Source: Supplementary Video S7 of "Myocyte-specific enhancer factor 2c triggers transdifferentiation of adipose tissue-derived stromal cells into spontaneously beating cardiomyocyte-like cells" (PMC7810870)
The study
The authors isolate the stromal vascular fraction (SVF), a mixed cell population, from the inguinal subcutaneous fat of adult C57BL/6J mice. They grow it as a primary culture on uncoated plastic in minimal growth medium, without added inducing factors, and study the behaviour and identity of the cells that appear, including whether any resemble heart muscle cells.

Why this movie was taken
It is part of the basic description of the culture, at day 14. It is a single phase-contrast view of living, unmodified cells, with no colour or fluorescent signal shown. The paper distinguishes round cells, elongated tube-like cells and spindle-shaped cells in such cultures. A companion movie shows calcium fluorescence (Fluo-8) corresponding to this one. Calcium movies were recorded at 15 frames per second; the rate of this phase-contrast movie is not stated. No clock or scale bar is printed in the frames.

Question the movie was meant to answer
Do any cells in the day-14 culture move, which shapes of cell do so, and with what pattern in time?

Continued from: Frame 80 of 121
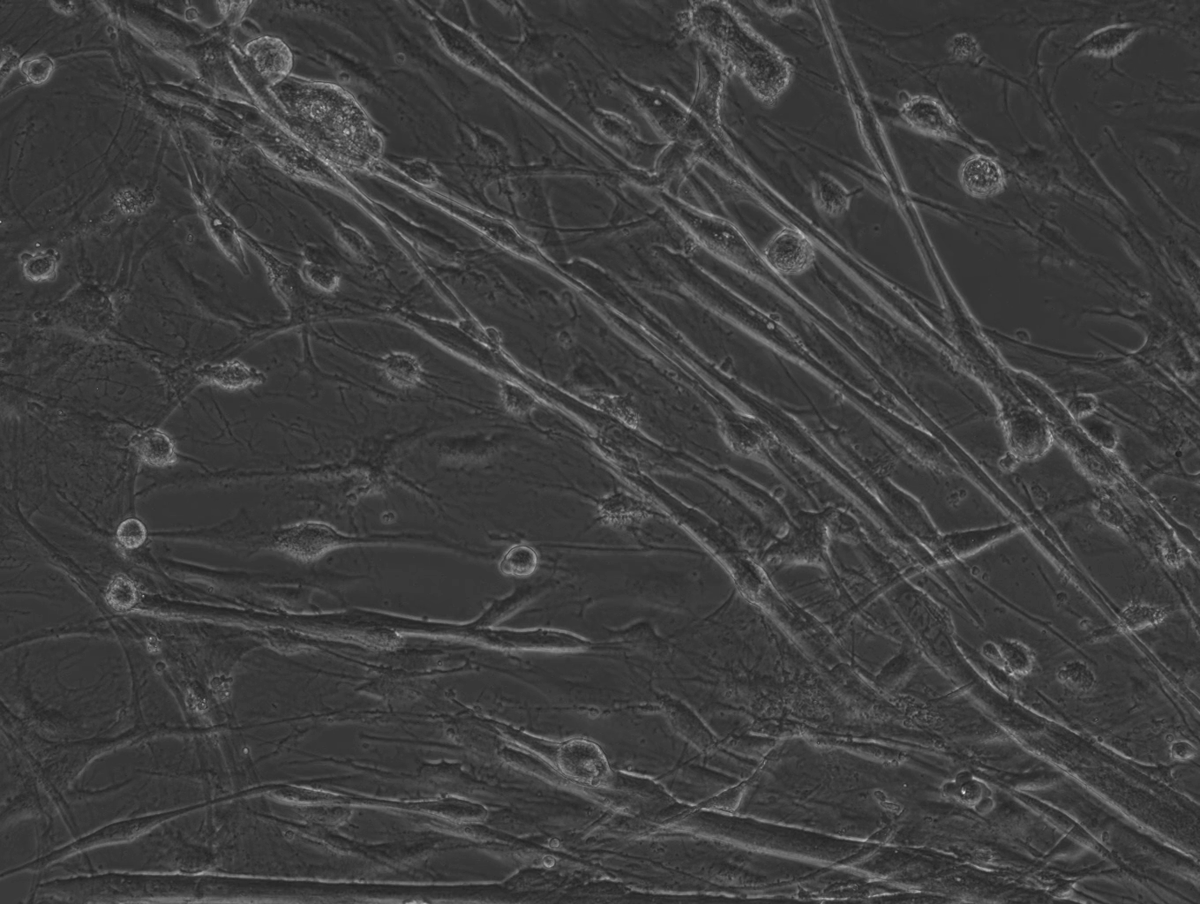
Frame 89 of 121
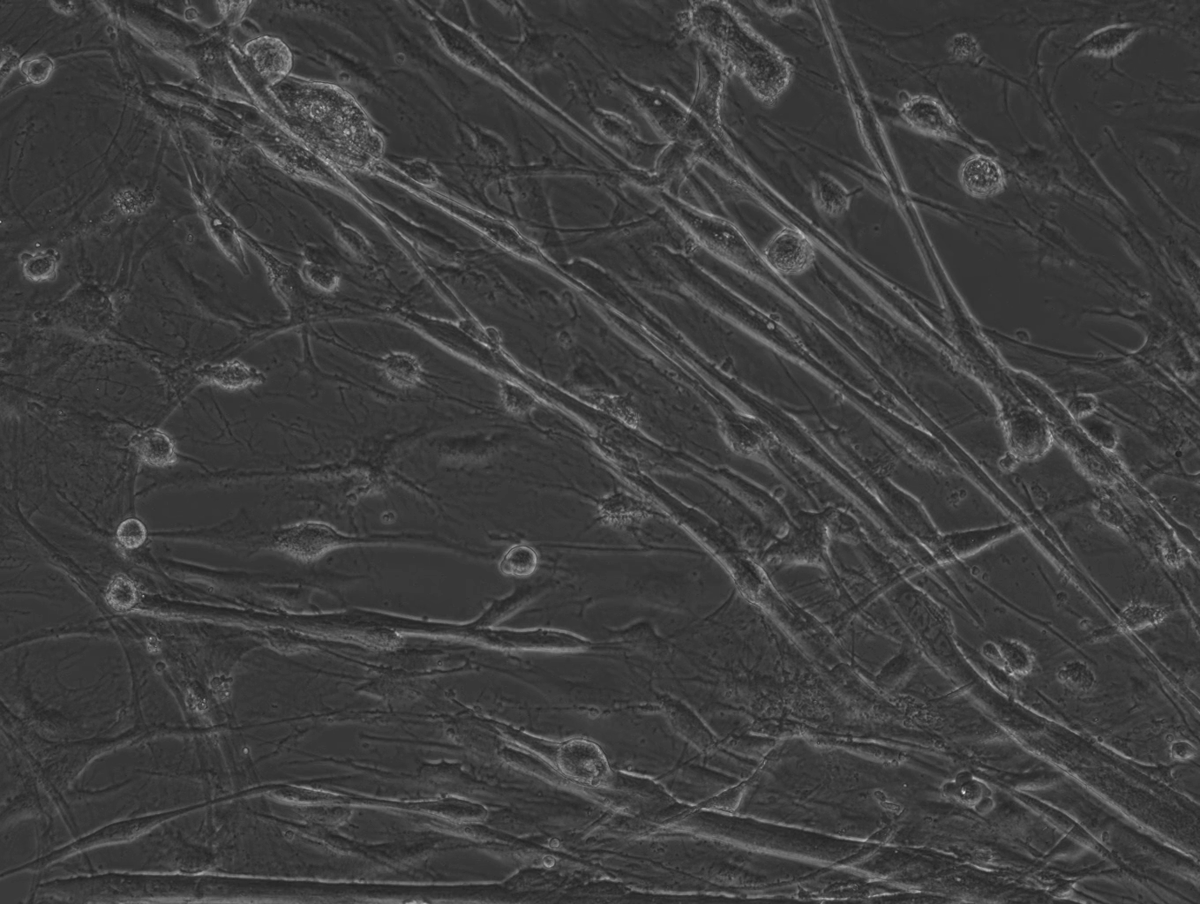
The head tube relaxes from its sixth beat and comes back to rest, with about half of the recovery by frame 82 and nearly all of it by frame 85. The round cell at the head and the granular cells along the tube separate again to their usual spacing. No tube starts a strong contraction in these nine steps.

The recovery follows the same time course as after earlier beats, which suggests that the tube repeats one stereotyped event and is not being damaged or held in lasting contracture. The tube along the outer flank is nearly at rest and the swollen-body tube stays long, so the bundle is close to a common resting state here. The slender tube beside the large round cell still makes small irregular shifts, which could be weak activity of its own or load passed on by its neighbours. The lower-edge tube remains quiet.

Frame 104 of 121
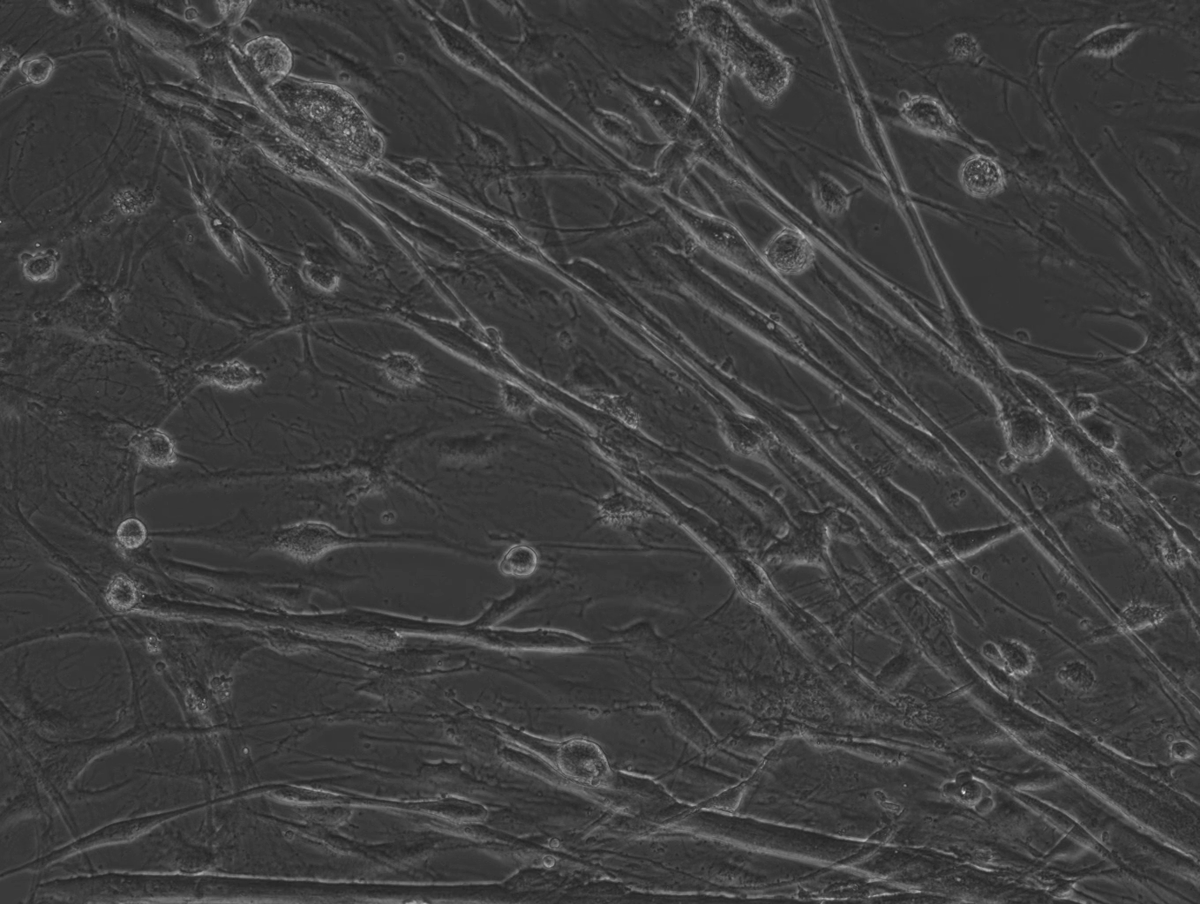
The head tube beats for the seventh time, between frames 89 and 91, thirteen frames after the sixth. This time the shortening is spread over two steps, after which the tube holds briefly and relaxes, reaching rest by about frame 99. The round cell at the head and the granular cells on the tube converge and part as before.

The other tubes do not take part. The tube along the outer flank stays relaxed, the swollen-body tube stays long apart from a slight tug, and the lower-edge tube and its round cell are still. A beat confined to one tube shows that this cell, or a chain joined to it, can be activated alone, and that its pull is too weak to move the flank tube visibly. The flank tube's earlier movements were therefore probably its own contractions and not mere drag.

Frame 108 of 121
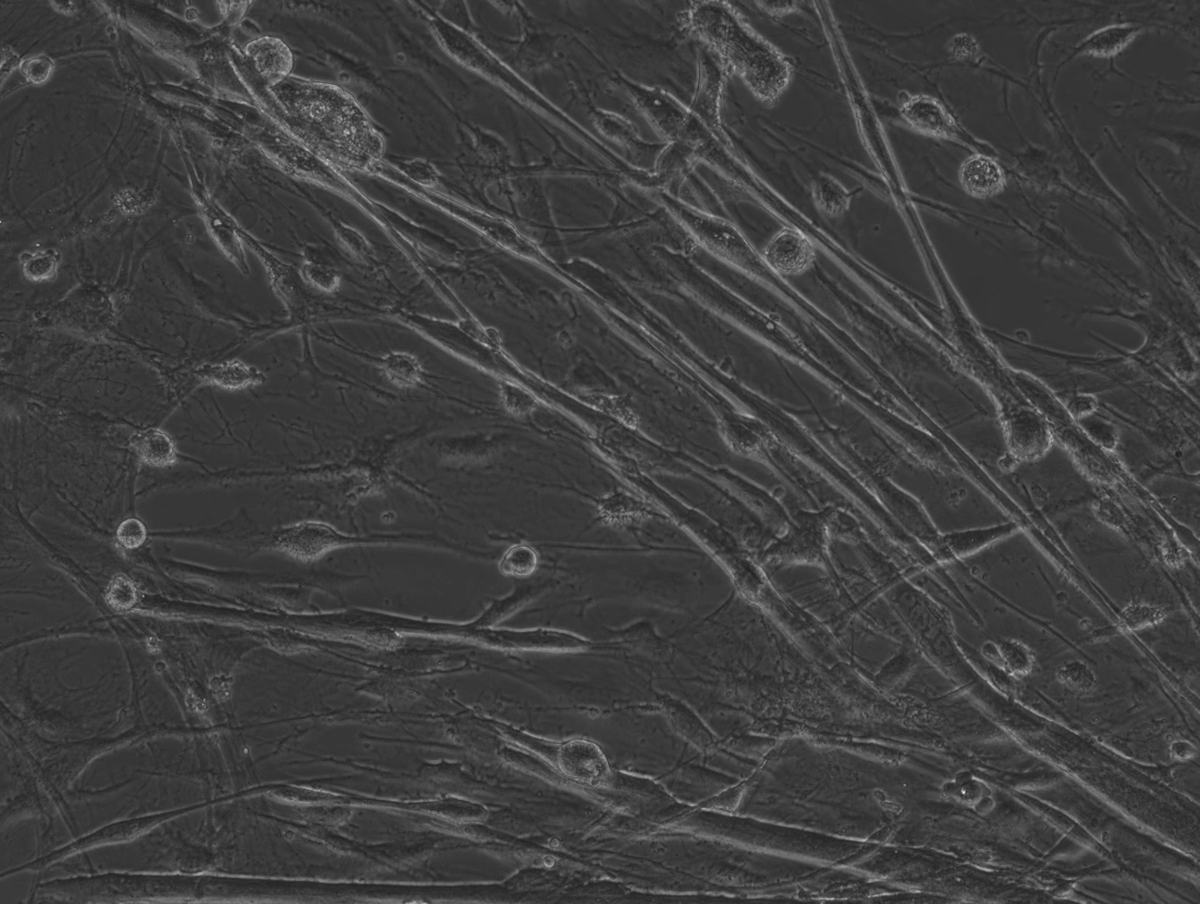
The head tube beats for the eighth time, between frames 105 and 106, sixteen frames after the seventh. It is shortest at frame 107 and has started to relax by frame 108. The granular cells on it and the round cell at the head draw together as in every earlier beat.

The tube along the outer flank answers this one. It starts to contract in the same step and is still contracting at frame 108, so it again rises more slowly than the head tube. After ignoring the sixth and seventh beats it joins the eighth, which keeps intermittent coupling and an independent slower rhythm both possible.

The swollen-body tube, long since about frame 65, also begins to shorten, and its attached spindle cell starts back up the bundle. The lower-edge tube does not contract, though tissue near the lower end of the flank tube is tugged slightly.

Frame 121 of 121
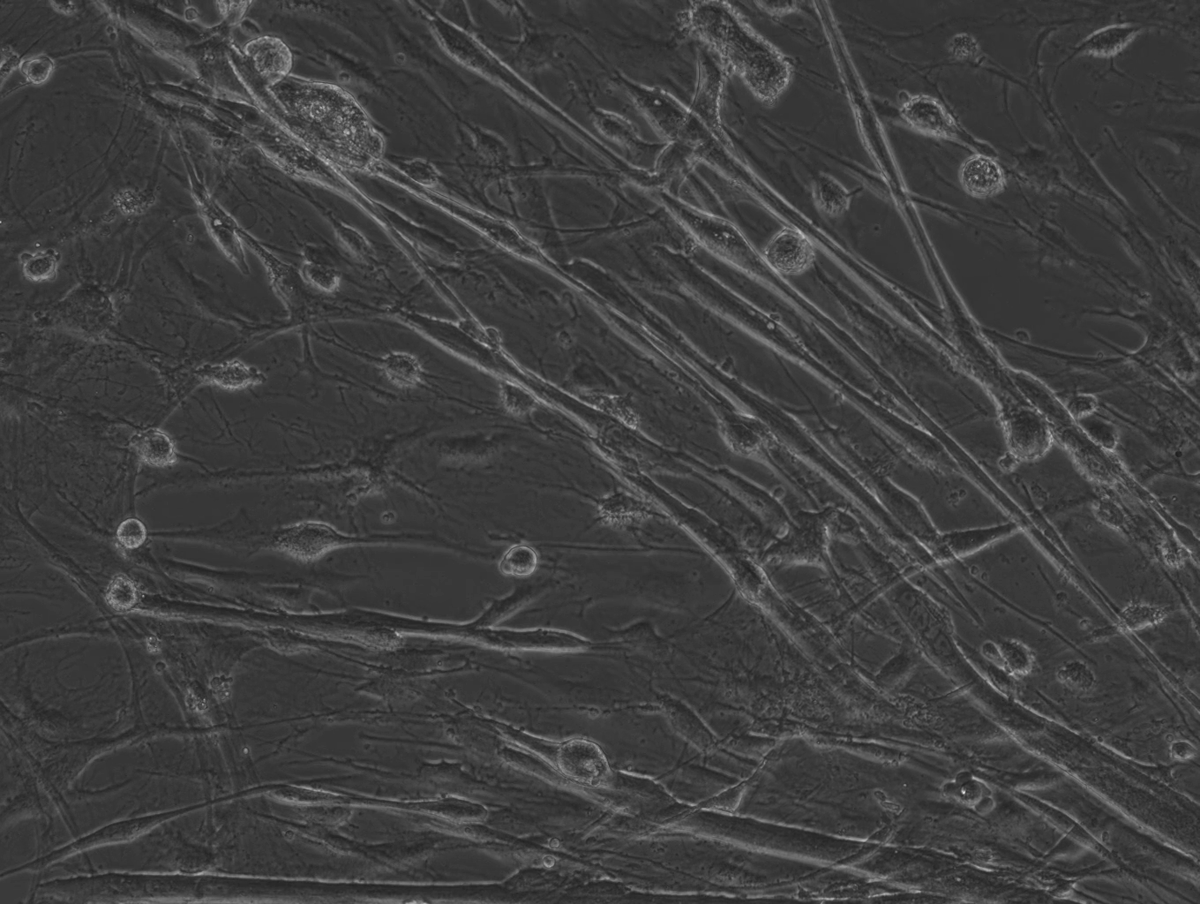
The head tube relaxes for the last time and rests from about frame 116, with no ninth beat before the end. The tube along the outer flank contracts fully at frame 109, holds its shortening for a few frames and then recoils, carrying with it the granular cell on its side. The swollen-body tube moves the other way: it shortens slowly to about frame 119, drawing its lower end and attached spindle cell up the bundle. The lower-edge tube stays still.

The culture thus contains tubes that contract spontaneously in at least three manners: brief beats in the head tube, eight in 121 frames at intervals of eleven to nineteen frames; slower contractions of the flank tube, with four clear onsets that each come close to a head beat; and long shortenings of the swollen-body tube. Isolated round cells on the plastic did not move. If the rate were 15 frames per second, the head tube would beat about once a second. Repetition fits cardiac-like cells but also spontaneously twitching myotubes, so muscle identity stays open.

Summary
This day-14 culture is contracting. Long tube-like cells in and around the diagonal bundle shorten and relax by themselves, while isolated round cells and the spindle cells lying off the tubes stay still. The tube from the head of the bundle makes eight quick beats, starting at frames 1, 15, 34, 50, 61, 76, 89 and 105. Each takes one to two frames to develop and about eight to relax, and draws the attached cells together by roughly 0.6 percent of their spacing. The tube along the bundle's outer flank contracts more slowly, from frames 15, 35, 61 and 105. The tube that passes the swollen cell body shortens over more than ten frames, in three spells. A thick lower-edge tube contracts once, strongly, from frame 16, by about 1.6 percent, dragging a round cell at its end and then returning it. Myosin pulling on actin after a calcium rise would explain these movements, but calcium is not reported here.

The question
Yes, cells move, and the active shape is the elongated tube. The head tube beats repeatedly but unevenly, every eleven to nineteen frames with a mean of about fifteen, which would be about once a second only if the rate were 15 frames per second. The flank tube contracts with four of those eight beats, starting in the same frame or one to two frames later. The swollen-body tube contracts slowly and the lower-edge tube only once, so the culture is not one synchronised unit. Several round, granular and spindle cells move, but only with the tube they touch, so they are probably passengers; the isolated ones do not move. Weak activity too small to move a cell cannot be excluded, and neither rhythm nor shape fixes the muscle type.

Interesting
First, the flank tube follows some head beats and ignores others. This could be excitation that sometimes fails to cross, stretch from one cell triggering the next, or two separate rhythms that meet by chance. The pattern is clear, the cause is not. In the companion calcium movie of the same field, the flank tube also fires less often than the head tube, about seven times to twelve, so its movement is not only drag. Blocking gap junctions, or cutting one tube while watching the other, would separate the possibilities.

Second, tubes side by side contract with very different time courses. The swollen-body tube shows long calcium plateaus in the companion movie, where the head tube shows brief spikes, so its slow shortening probably reflects sustained calcium. It might be a different cell type or an immature state. In semi-solid cultures of mouse fat SVF, thick tubes that beat were cardiac-like and stopped without external calcium, while thin tubes carried a skeletal marker as well [PMC4206990]. Staining these same tubes for cardiac troponin T and myogenin after filming would test this.

Third, the round cell at the lower edge moves by less than a tenth of its width from frame 16 and has returned by about frame 35. The tube's far part moves the opposite way at the same time, so the tube is probably the motor. That cell showed no clear calcium change in the companion movie, but that recording need not include such a rare event. Simultaneous calcium and phase-contrast imaging would settle it.

